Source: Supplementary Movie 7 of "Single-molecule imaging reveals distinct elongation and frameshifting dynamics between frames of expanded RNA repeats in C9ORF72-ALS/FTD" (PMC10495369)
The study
The authors image translation of single reporter mRNAs in live human U-2 OS cells to study how the repeat, linked to ALS/FTD, is translated in its reading frames, which encode the dipeptide repeats poly-GA, poly-GP and poly-GR.

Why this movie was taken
It is a ribosome runoff experiment. Each stable cell line expresses an AUG-started reporter with SunTag placed before 70 repeats in one frame. Harringtonine (3 µg/mL) blocks new initiation but lets ribosomes already elongating continue. Red (RNA): mRNA labelled through MS2 sites and tethered to the plasma membrane for tracking. Green (ST): SunTag on nascent peptides, bound by scFv-sfGFP, marking translation sites. Three panels, selected parts of different cells: GA (left), GP (middle), GR (right). TIRF imaging, one frame every 10 s; printed clock 00:00 to 20:00 (min:s). Imaging began 1 min after drug; whether the clock counts from drug addition or imaging start is unclear. Scale bar 5 µm.

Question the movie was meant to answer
After initiation is blocked, what happens to the translation-site signal over time in each reading frame, and does it differ between frames?

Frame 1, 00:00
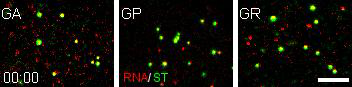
Each mRNA here is a small translation factory tethered to the plasma membrane by its MS2 sites. Ribosomes start at the AUG and make the SunTag first; scFv-sfGFP binds the epitopes as they emerge, and the ribosomes then read the 70 repeats as poly-GA, poly-GP or poly-GR. Because the tag precedes the repeats, a ribosome crossing or stalled in them still holds a labelled peptide, so SunTag intensity roughly reports ribosome load. Normally new initiation replaces ribosomes that terminate and release their peptides. Harringtonine, known to trap ribosomes at the start codon, stops that resupply, so the rate of SunTag loss from an mRNA should report how fast ribosomes clear each frame. Slow elongation or stalling would prolong it.

At the first frame, polysomes are still loaded in all three cells: SunTag spots coincide with mRNA in GA, GP and GR. Their brightness varies, probably because mRNAs carry different numbers of nascent peptides. Some mRNAs, clearest in GR, lack detectable SunTag and are probably untranslated or too early in translation to show it. A few SunTag spots have little RNA signal and could be released peptide or weakly labelled mRNA. With the drug possibly already acting for a minute, some runoff may have begun, but no frame difference can be judged yet.

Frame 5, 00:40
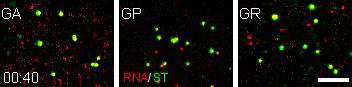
Ribosomes already on the mRNAs are still holding their nascent peptides: nearly every translation site keeps its SunTag through these 40 s in GA, GP and GR, with no consistent dimming in any frame. Runoff has therefore not visibly emptied the polysomes. Even without stalling, a ribosome that has made the tag must finish the repeats and any downstream coding sequence before releasing it, and ribosomes still within the tag can add epitopes, so an early lag is expected.

One GA site brightens, appears double, shrinks and doubles again within tens of seconds. That reversal is too erratic for new initiation and probably reflects a second SunTag particle, or part of a flexible polysome, moving nearby within the TIRF layer. In GP, a faint SunTag spot with little RNA fades almost completely, as expected if untethered peptide diffuses away, though bleaching is possible. The SunTag-negative GR mRNAs stay negative, compatible with blocked initiation but equally with mRNAs that were already silent.

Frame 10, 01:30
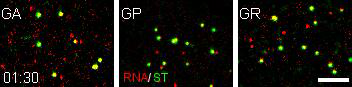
Most ribosomes engaged at the start are probably still on their mRNAs, because SunTag persists at nearly all bright translation sites in GA, GP and GR. The first runoffs are on weakly loaded GP mRNAs: the one beside the right-hand polysome loses most of its SunTag between 01:00 and 01:20 while its RNA stays, and the RNA-rich member of the lower pair fades similarly. They probably carried few ribosomes near the end of the reading frame. The bright polysomes are not emptying, which could be the normal transit delay or slow elongation.

In GR, the SunTag-negative mRNA near the upper right edge does the opposite and begins to show SunTag from about 01:00, with its RNA no brighter. That favours ribosomes starting to make the tag over movement into view; they probably initiated just before the drug took full effect. Another GR mRNA without SunTag becomes clear late in the interval and more likely moved into view than ran off.

The GA site that kept doubling stays small from 00:50, which fits departure of a separate SunTag particle. Another GA pair draws together into one compact spot, probably two tethered mRNAs moving close, so this is not a gain in translation.

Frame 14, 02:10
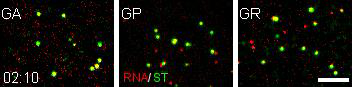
Bright translation sites in all three frames still hold most of their nascent SunTag, so neither GA, GP nor GR is visibly emptying ahead of the others. In GR, the formerly silent mRNA near the upper right edge keeps gaining SunTag while its RNA stays steady, so its ribosomes are probably still filling out the tag, and the block was not yet complete everywhere when they started. In GA, the compact spot separates again into two bright particles, each carrying RNA and SunTag, which supports two tethered polysomes passing close together with neither losing its ribosomes.

A SunTag particle with little RNA comes and goes at the GA edge and is bright by 02:10; a fainter one appears in GR. Without a tracked mRNA beneath them, these are more likely mobile peptides or poorly labelled polysomes entering the TIRF layer than newly active mRNAs. Released peptide is possible, but no matching loss identifies a source. The small GA site is weaker in both SunTag and RNA at 02:10, so movement out of focus explains it as well as peptide release. In GP, a faint companion reappears beside its site and then merges with it, consistent with local diffusion. A GR edge site disappears, probably by leaving view.

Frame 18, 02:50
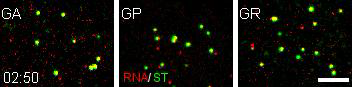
Ribosomes still hold nascent SunTag at nearly all bright translation sites in GA, GP and GR, and two GR mRNAs are gaining it. The upper right edge mRNA is now clearly loaded, and from about 02:30 SunTag also emerges on the lower member of the SunTag-negative pair at the left, while its partner stays silent. RNA at both is steady, so ribosomes making the tag explain the gain better than a change of focus. Either a few initiations escaped the early drug or these ribosomes moved slowly through the tag. The persistence elsewhere still cannot separate normal transit from stalling.

The small GA site keeps weak SunTag and may be losing its last ribosomes, but it is too variable to call. The neighbouring GA pair spreads apart and touches again with both partners bright, as two independently tethered polysomes would. The brightest GP site is elongated again, probably because it contains two close polysomes or one that is extended.

SunTag particles with little RNA behave differently: the one at the GA edge shifts and fades from 02:40, and two appear in GR beside stable sites. Their comings and goings suggest released peptides or poorly labelled polysomes; no neighbouring site shows a matching loss.

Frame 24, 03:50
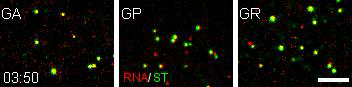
Ribosomes may now be starting to leave GA mRNAs while GR mRNAs are still loading or holding. In GA, one upper translation site loses about half its SunTag gradually from about 03:10 to 03:50 with its mRNA still in place, as runoff predicts, although some RNA dimming means drift in the TIRF layer could contribute; the other upper site begins to fade at the end. The already weak GA site brightens briefly and then fades in both signals. Other GA sites stay loaded, so clearance is not synchronous, probably because mRNAs started with different ribosome loads and positions.

In GR, the left-hand mRNA that was silent at first now carries clear SunTag, and the upper right edge mRNA keeps brightening, both with steady RNA. Their ribosomes have evidently moved further through the tag, so elongation has not stopped in GR. Two RNA-poor GR particles fade over tens of seconds nearly in place, which favours restrained particles or poorly labelled polysomes over freely diffusing peptide.

In GP, one site vanishes by 03:30 as a second SunTag particle appears beside a neighbouring site, suggesting movement rather than release. A lower GP site becomes richer in RNA, possibly losing peptides. These few losses do not establish a frame difference.

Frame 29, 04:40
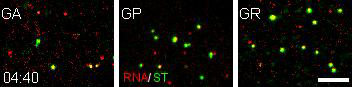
GA ribosomes are now clearly running off. Three mRNAs, the two uppermost and the one beside the close pair, shift from SunTag-rich to RNA-dominated and by 04:30-04:40 show RNA with almost no SunTag. Because each mRNA stays in view, drift out of the TIRF layer cannot easily explain this. The last ribosomes have probably finished and released their peptides, with harringtonine preventing replacement. This strengthens the earlier reading of runoff at the upper site. The remaining GA pair and lower site also shrink but keep SunTag, while the middle site keeps SunTag as its RNA signal weakens, so clearance is still uneven.

Most GP and GR mRNAs still hold nascent SunTag. One GP particle moves away from its neighbour and disappears, more like motion than termination, and one small GR site fades in both signals, so its loss is ambiguous. This is the first hint that GA clears sooner, perhaps because ribosomes slow in GP and GR, but few mRNAs and different starting loads keep it tentative.

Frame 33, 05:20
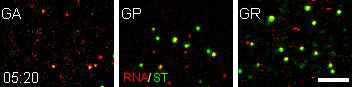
GA polysomes are now nearly empty. The lower mRNA and the close pair lose SunTag over these 40 s until their RNA signal is relatively stronger, with only weak SunTag left by 05:20. The upper mRNAs remain in view essentially without SunTag, so their clearance has lasted, as expected with initiation blocked. The middle GA site shrinks through 05:10 and is gone by 05:20. Because its RNA disappears too, either runoff followed by loss of the mRNA from the TIRF layer or movement alone could explain it.

Most GP and GR mRNAs remain loaded, which strengthens the hint that ribosomes leave GA sooner; slower elongation or stalling in the other repeats is a plausible cause. A lower GP site becomes more RNA-dominated, so some ribosomes may be finishing there, while the elongated right-hand site separates into two particles. In GR, a bright site carrying SunTag and RNA appears from 05:00, more likely an already loaded polysome entering the TIRF layer than new translation.

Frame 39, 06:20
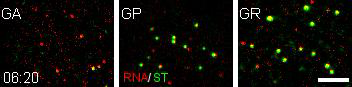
The last ribosomes are leaving most of the remaining GA mRNAs. The lower mRNA loses its remaining SunTag in one 10 s step after 05:20, then persists as nearly pure RNA. At the middle GA site, RNA is clear again by 05:40 in the same place, without SunTag, and stays so. Its sudden loss at 05:20 was therefore runoff, with the mRNA only briefly hard to see. Such abrupt losses with the mRNA still in place fit the final one or few ribosomes terminating, or several finishing close together. One member of the close pair still holds SunTag, and the small mRNA right of centre shows a weak remnant, so a few ribosomes remain.

GP and GR polysomes mostly stay loaded, widening the contrast with GA and fitting slower elongation or stalling there. In GP, the brightest site resolves into two SunTag particles, supporting the earlier suspicion of two close polysomes, while the right-hand pair's SunTag-rich partner drifts away and dims. The central GR site becomes more RNA-dominated, as its SunTag falls with RNA steady; early peptide loss is likely, though it fluctuates.

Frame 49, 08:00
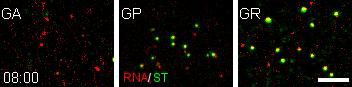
The GA mRNAs in view have now run off almost completely. The last strongly loaded member of the close pair keeps its SunTag until 06:50 and loses it by 07:10. RNA remains at that spot without SunTag through 08:00, so its final ribosomes most likely terminated with no replacement. Only the small mRNA right of centre still flickers with weak SunTag, perhaps a last slow ribosome.

Ribosomes remain on most GP and GR mRNAs, strengthening the case for slower elongation or stalling there, although loading and cell-to-cell differences still matter. GP is nevertheless losing peptide: its total SunTag is down by about a third from its early level, and a lower mRNA is left dominated by RNA. The central GR site becomes RNA-dominated by 07:40-08:00 with its RNA unchanged, supporting its suspected peptide loss. A lower-left GR site fades in both signals, so its loss is ambiguous.

The two bright GP polysomes separate further, each keeping SunTag, and from about 07:00 a mobile SunTag-bearing particle arrives in GP and settles beside a central site, so local gains of signal here can be arrivals. A bright, RNA-poor GR particle at the edge is present at 06:50, absent at 07:10 and back at 07:20, as mobile peptide or a passing polysome would be.

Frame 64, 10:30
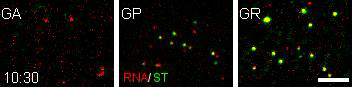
GP polysomes are now clearing too, gradually and one mRNA at a time, while GR polysomes mostly keep their nascent peptides. GP total SunTag passes half of its early level at about 09:10, some 4-5 min later than GA did. Several GP sites lose SunTag: the upper-left mRNA and the lower pair become mainly RNA, and the lower partner of the central pair dims. Because RNA persists, termination and peptide release probably contribute, although the RNA of several GP mRNAs dims too, so drift or bleaching adds to the decline. The right-hand polysome again separates from a mobile, RNA-poor SunTag particle.

Most GR mRNAs hold strong SunTag through 10:30, so the apparent order is GA, then GP, then GR, consistent with slower elongation or stalling in GR. The central GR site stays at roughly a third of its starting SunTag apart from brief flickers near 09:40 and 10:00, which strengthens the reading that some of its peptides were released. A lower-left GR site carrying both signals reappears from about 08:30, making movement a likely explanation for the earlier loss there.

The small GA mRNA shows its last weak SunTag around 10:00; the other GA mRNAs in view stay without it, consistent with sustained initiation block.

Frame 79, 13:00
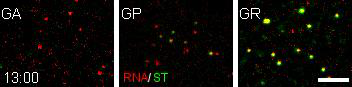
GP ribosomes keep leaving their mRNAs, while most GR polysomes still hold nascent peptide well after GA has emptied. In GP, the cluster of central sites dims gradually over these 2.5 min. Its right-hand member shifts to RNA-dominated by about 12:10, and the lower pair drops its residual SunTag while RNA remains, so peptide release is the likeliest cause. The right-hand polysome keeps SunTag, showing that clearance is uneven from mRNA to mRNA. RNA on many GP mRNAs has also fallen to roughly half or less since the start, which release cannot explain, so drift or bleaching exaggerates the GP decline; SunTag still falls further than RNA.

In GR, the brightest sites barely change, supporting slow or stalled ribosomes, although they are too bright in the display to reveal a modest loss; less bright GR sites dim slightly. The central GR site becomes brighter in both signals by 11:40, more likely by moving in the TIRF layer than by escaping the initiation block. The lower-left site fades in both, so its loss is ambiguous.

In GA, an mRNA without SunTag is clear near where the small, weakly labelled one had been, probably the same molecule now emptied; others that come into view are emptied or silent.

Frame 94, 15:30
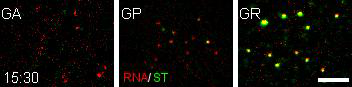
GR polysomes still hold their nascent peptides at 15:30, while GP mRNAs carry only weak remaining SunTag and GA mRNAs essentially none. The brightest GR sites scarcely change, so ribosomes there are probably stalled or moving very slowly, though a heavy starting load would also prolong the signal. GR is not static: the lower-right site drops to about half its SunTag around 14:40 with its RNA unchanged, probably as some ribosomes finish, and the central site fluctuates at a low level. A bright SunTag particle appears between the upper GR sites at 14:00, shows RNA by 14:20 and persists. Its sudden arrival, already loaded, favours entry into the TIRF layer over new initiation.

In GP, the central and upper-right sites have become more RNA-dominated by 15:30, consistent with gradual release. The right-hand polysome moves away from a neighbouring RNA-dominated mRNA and keeps reduced SunTag, so the two are separate molecules with different ribosome loads.

A weak SunTag signal coincides with one of the lower-right GA mRNAs around 13:20 and fades within about 40 s, more like a passing peptide than resumed translation.

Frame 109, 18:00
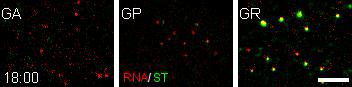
GR ribosomes are now finishing on a few mRNAs, each abruptly, while the most heavily loaded GR polysomes still hold nascent peptide. The central GR mRNA loses most of its SunTag in one 10 s step at 15:50 and the leftmost in one step at 16:10, both with RNA still in place. The leftmost is the mRNA that was silent at first and acquired SunTag only after 02:30, so its peptide was held for about 13 min before release. Such a sharp loss after a long hold fits the last one or few ribosomes finally leaving, and is hard to explain by bleaching. A much brighter, RNA-poor SunTag particle is already nearby at 16:00 and lies over this mRNA near 16:40 before leaving, so it is probably a passing particle rather than the released peptide. The bright upper sites persist, consistent with stalled or very slow ribosomes.

In GP, the right-hand polysome, the last strong holdout, loses most of its SunTag by about 17:00 while its RNA stays at a similar level, so release is likely; both are weak by 18:00. GA mRNAs remain without sustained SunTag.

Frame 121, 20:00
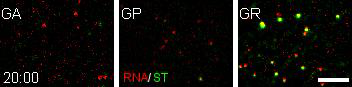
GR ribosomes remain on their mRNAs to the end of the movie, while GP has nearly finished clearing and GA stays empty. The upper GR polysomes keep strong SunTag together with RNA at 20:00, long after GA ran off, so their ribosomes are probably stalled or extremely slow in the poly-GR frame. Summed over the sites in view, GR still shows about 70% of its peak SunTag, though clipping of the brightest sites and arrivals make this a rough figure. Other GR mRNAs do clear: the central and leftmost ones stay almost pure RNA, and the lower-right one loses its remaining SunTag abruptly at 18:50 with RNA still present, consistent with late termination. RNA-dominated molecules also come into view at the left edge and beside an upper-right polysome, probably mobile mRNAs that are emptied or silent.

In GP, the right-hand holdout stays RNA-dominated with almost no SunTag, which confirms that its loss lasted. A SunTag-bearing particle appears low in the GP cell from about 19:10, more likely arriving than newly initiated.

The final order, GA, then GP, then GR, supports frame-dependent elongation, though one cell each and unequal starting loads limit rate estimates.

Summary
Ribosomes on these tethered mRNAs make the SunTag first and then the repeats, so scFv-sfGFP on an mRNA reports ribosomes that have not yet released their peptide. Harringtonine stops resupply at the start codon, leaving loaded ribosomes to finish. At 00:00 most mRNAs in all three cells carried SunTag, and little cleared before about 03:00 apart from two weakly loaded GP mRNAs near 01:00. Two initially silent GR mRNAs instead gained SunTag between 01:00 and 05:00. GA then emptied quickly, passing half at about 04:30; the last strong site cleared by 07:10, with one weak remnant until about 10:00. RNA stayed, which supports release over loss of focus. GP declined gradually from about 04:40, reaching half near 09:10 and a tenth near 15:20; its RNA dimmed too, so drift or bleaching adds to that decline. GR held about 70% of its peak at 20:00, with a few abrupt losses after 14:40. The remaining GR ribosomes are probably stalled or very slow.

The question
After initiation is blocked, translation-site SunTag falls in every frame but at different speeds: GA fastest, GP intermediate, GR slowest and incomplete at 20 min. All are loaded at 02:50; GA is nearly empty at 05:20 while GP and GR are not; at 13:00 GP is weak and GR bright; at 20:00 only GR retains several strong sites. The movie answers clearly for these cells, but only partly for the frames in general: it shows one cell per frame, few mRNAs and unequal starting loads. It gives no reliable rates, GP is partly confounded by RNA dimming, and the brightest GR sites are clipped in the display, hiding modest loss. Some persistence is not specific to repeats: on repeat-free SunTag reporters about 5-10% of mRNAs stayed bright 15 min after harringtonine (PMC4889334). Here most GR mRNAs do. Poly-GR is known to stall ribosomes in a reporter assay (PMC7124463). The uncertain clock zero shifts absolute times by about a minute, not the order.

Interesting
1. One GR mRNA was silent until 02:30, gained SunTag until about 05:00-06:00, held it for some 10 min and lost it in one 10 s step at 16:10, its RNA still there. It may show one ribosome, or a short convoy, crossing the tag, stalling and leaving. The course is clear; the ribosome number is a guess. Single-peptide calibration would count them, and earlier drug addition would show whether this initiation escaped the block.

2. GR mRNAs behave unequally: some empty in steps while bright neighbours keep SunTag and RNA for 20 min. In the paper's companion movie of GR runoff, ZNF598 knockdown is described as prolonging runoff, so quality control, which senses collided ribosomes (PMC6224477), probably helps clear some of them; here it may be slow, or saturated on crowded mRNAs. The unequal clearance is fairly certain, its cause not. In another companion movie, a bleached GR site recovers only about 60% of its SunTag within minutes while GA recovers fully, as if part of the GR load does not turn over. Puromycin added at 20 min would test whether the held peptides are releasable.

3. RNA-poor SunTag particles appear beside polysomes, and two in GR faded nearly in place between 02:50 and 03:50. They could be restrained released peptides or polysomes with poor RNA labelling. Confidence is low. Faster imaging with a second mRNA label, compared with a SunTag reporter lacking repeats, could identify them.

